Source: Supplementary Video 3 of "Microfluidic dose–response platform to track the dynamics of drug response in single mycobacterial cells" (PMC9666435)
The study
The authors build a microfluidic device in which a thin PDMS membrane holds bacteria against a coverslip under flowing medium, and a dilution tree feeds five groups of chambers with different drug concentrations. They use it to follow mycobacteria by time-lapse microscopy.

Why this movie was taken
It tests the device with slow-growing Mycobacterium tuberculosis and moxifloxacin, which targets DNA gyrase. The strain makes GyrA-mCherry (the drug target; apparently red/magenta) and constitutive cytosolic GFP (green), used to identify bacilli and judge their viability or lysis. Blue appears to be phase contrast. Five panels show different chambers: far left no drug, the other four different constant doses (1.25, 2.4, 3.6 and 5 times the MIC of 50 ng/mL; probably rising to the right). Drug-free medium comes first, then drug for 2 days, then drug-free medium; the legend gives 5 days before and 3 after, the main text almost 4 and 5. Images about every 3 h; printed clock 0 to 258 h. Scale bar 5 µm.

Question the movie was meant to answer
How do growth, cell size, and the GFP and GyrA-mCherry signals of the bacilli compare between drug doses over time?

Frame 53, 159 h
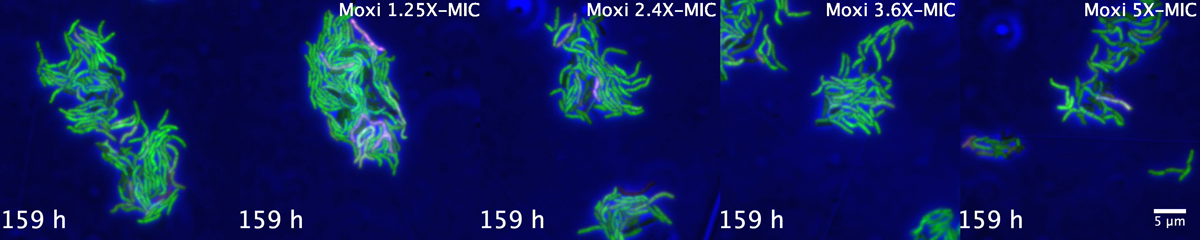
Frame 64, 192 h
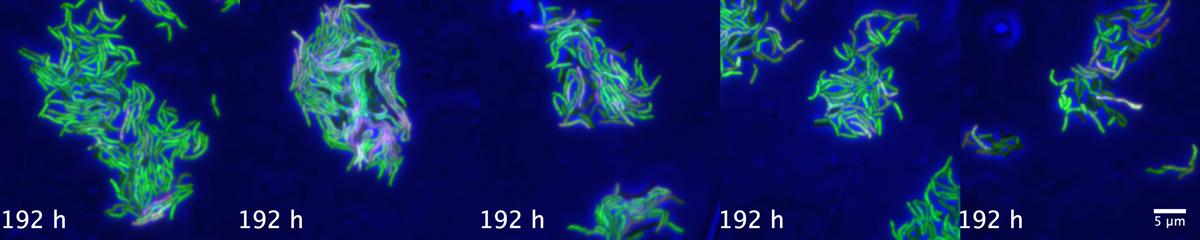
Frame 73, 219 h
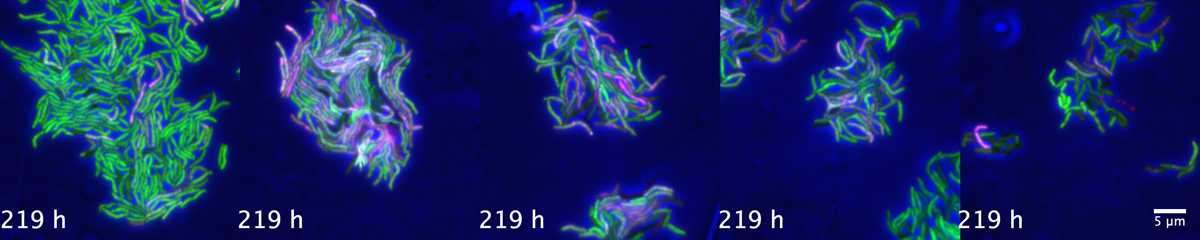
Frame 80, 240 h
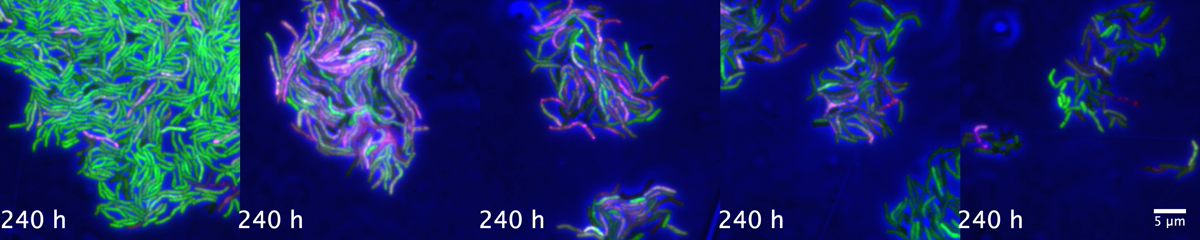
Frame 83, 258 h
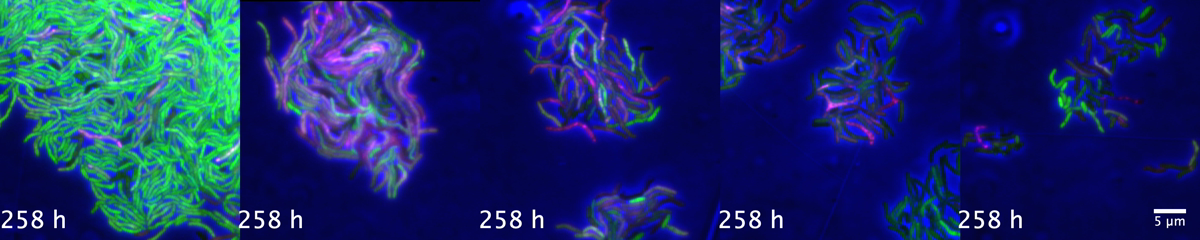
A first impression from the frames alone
A few bacilli at the highest dose look GFP-bright already during exposure and keep that GFP for days without growing. Frames: by 171-183 h some rods on this side of the cluster are distinctly brighter in GFP than their neighbours. A bright group remains in the same place at 198-258 h while most other cells dim and none expand. The late survivors of the signal may therefore come from the subset that was already bright. Inference: they could be dormant survivors with working protein synthesis, or dead cells whose envelopes sealed in stable GFP. The brightening before arrest favours protein made while growth slowed, but does not prove viability.

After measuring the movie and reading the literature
Longest-glowing TB bacilli were mostly one bright family
In one chamber at the highest moxifloxacin dose, 8 of at least 10 tuberculosis bacilli still bright green more than three days after the drug was removed trace back to one founder cell whose descendants were already brighter than their neighbours when the drug arrived; nothing in the movie tests whether they are alive, and the other three dosed chambers do not show the same rule.

No test in this movie shows whether the late-bright bacilli are alive, and one family in one spot cannot separate ancestry from position. Within those limits the observation holds.

At five times the MIC most M. tuberculosis bacilli lose cytosolic GFP in the days after moxifloxacin is washed out. Seven traced rods in one patch were about 1.6 times brighter than nearby dimming rods at drug onset, twice as bright at 198 h, and nearly four times at 258 h; sampling width changes the sizes, not the direction. Drift is below a pixel. Touching and near-saturation inflate two rods only.

Three corrections follow. The bacilli did grow: two well-separated rods lengthened by about 1.5 um each between the start of drug and 198 h, then stopped. Brightening was partial: four of seven rose clearly, the others were flat, fell or rose slightly, and much of the later contrast is neighbours fading. And the contrast was present when drug arrived.

Traced back, all eight rods of the patch derive from one founder beside the clump, one link being less certain. They also held about three times more GyrA-mCherry, which later halved. So most of the late glow marks a family, not scattered individuals: 8 of at least 10 late-bright rods, with two outside it in the upper cluster.

Much speaks against a general rule. The rod touching the founder was equally bright before drug, yet faded. A bright filament lost its GFP abruptly after washout, consistent with lysis. Three of nine dim rods lost GFP as slowly as the bright ones. Across the chamber, earlier brightness predicted final brightness but not the fraction kept, so a high starting level explains much. In none of the three other dosed chambers were late-bright cells bright earlier. Video 2 has no GFP.

Position remains a rival, although five of nine dimming rods lie within 2 um of a bright one. Slow loss without regrowth needs no protein synthesis, so sealed dead cells would look the same; growth shows only that they were alive until about 198 h.

The paper already counts such bacilli as intact, non-growing and likely viable, a small fraction at this dose. In what was read it does not trace them back or mention families. In E. coli, retained GFP in viable non-growing cells and lineage-clustered fates set before stress are both known. What is left is one suggestive example in M. tuberculosis, worth a lineage analysis of the authors' full set of microcolonies.

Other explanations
1. Physiological state, dead or arrested but sealed cells holding stable GFP (about 0.5). For: no regrowth in 60 h, GFP only declines, GyrA-mCherry halves. Against: A and D were growing until about 198 h; later state untested.
2. Physiological state, living non-growing bacilli, the paper's reading (about 0.3). For: GFP largely kept in 5 of 8. Against: no regrowth, no probe, and holding GFP needs no synthesis.
3. Cause is position (edge of cluster, flow, membrane contact), not family (about 0.3). For: one patch at the edge. Against: five of nine dimming rods lie within 0.9-1.8 um of a bright one, including H at 1.4 um.
4. Focus, overlap or display artefact (below 0.1 for the whole effect). Touching and near-saturation inflate C and C2; rods A, D and G, lying apart, are bright too. Deeper or defocused clump cells may lower some dim values, mainly M and Q, and so inflate the onset ratio.
5. Bleaching: unlikely; all rods in a field get the same light and the bright ones lose least on the median.

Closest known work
Nearest: PMC9666435 (source, opened): the same class of intact, GFP-positive, non-growing bacilli. Left as new: back-tracing in one patch to one family already bright at drug onset.
PMC5738893 (opened): E. coli followed before, during and after ampicillin; viable non-growing cells keep GFP reporter signal while susceptible cells lose it, confirmed by live/dead stain. Differs in organism, drug, promoters and a real viability test.
PMC3527273 (opened): E. coli microcolonies under low streptomycin; brightness and fate cluster by sub-lineage, traced to divisions before stress; the more fluorescent sister tends to give more stressed progeny. Same lineage logic, different drug, dose and direction.
PMC10581089 (opened): E. coli survival of ampicillin or apramycin shows several generations of memory, by fluctuation test, without imaging of bright cells.
PMC11099131 (opened, passages): same laboratory, later; cites its earlier finding that pre-existing variation in DNA damage response goes with differential drug susceptibility in mycobacteria. That earlier paper was not found or read.

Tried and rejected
Optical-flow tracking from frame 64 back to 43 lost moving rods (a check overlay), so its values were discarded for hand-traced axes. Flow was used only over frames 61-83 to compare chambers, where it recovered the visible bright group at 5x MIC (88% of late-bright segments in the top third at 183 h). Rejected: 'all brightened under drug', 'never grew', 'all late-bright rods are one family', and 'slow GFP loss is unique to the bright rods'. 'Bright rods are paler in phase' was dropped because magenta mCherry adds to blue. The long green-and-red filament X lost its GFP abruptly between frames 64 and 66 (157 to 5), so brightness alone does not protect. One coordinate guess for the lower-right rod missed the cell and is not used.

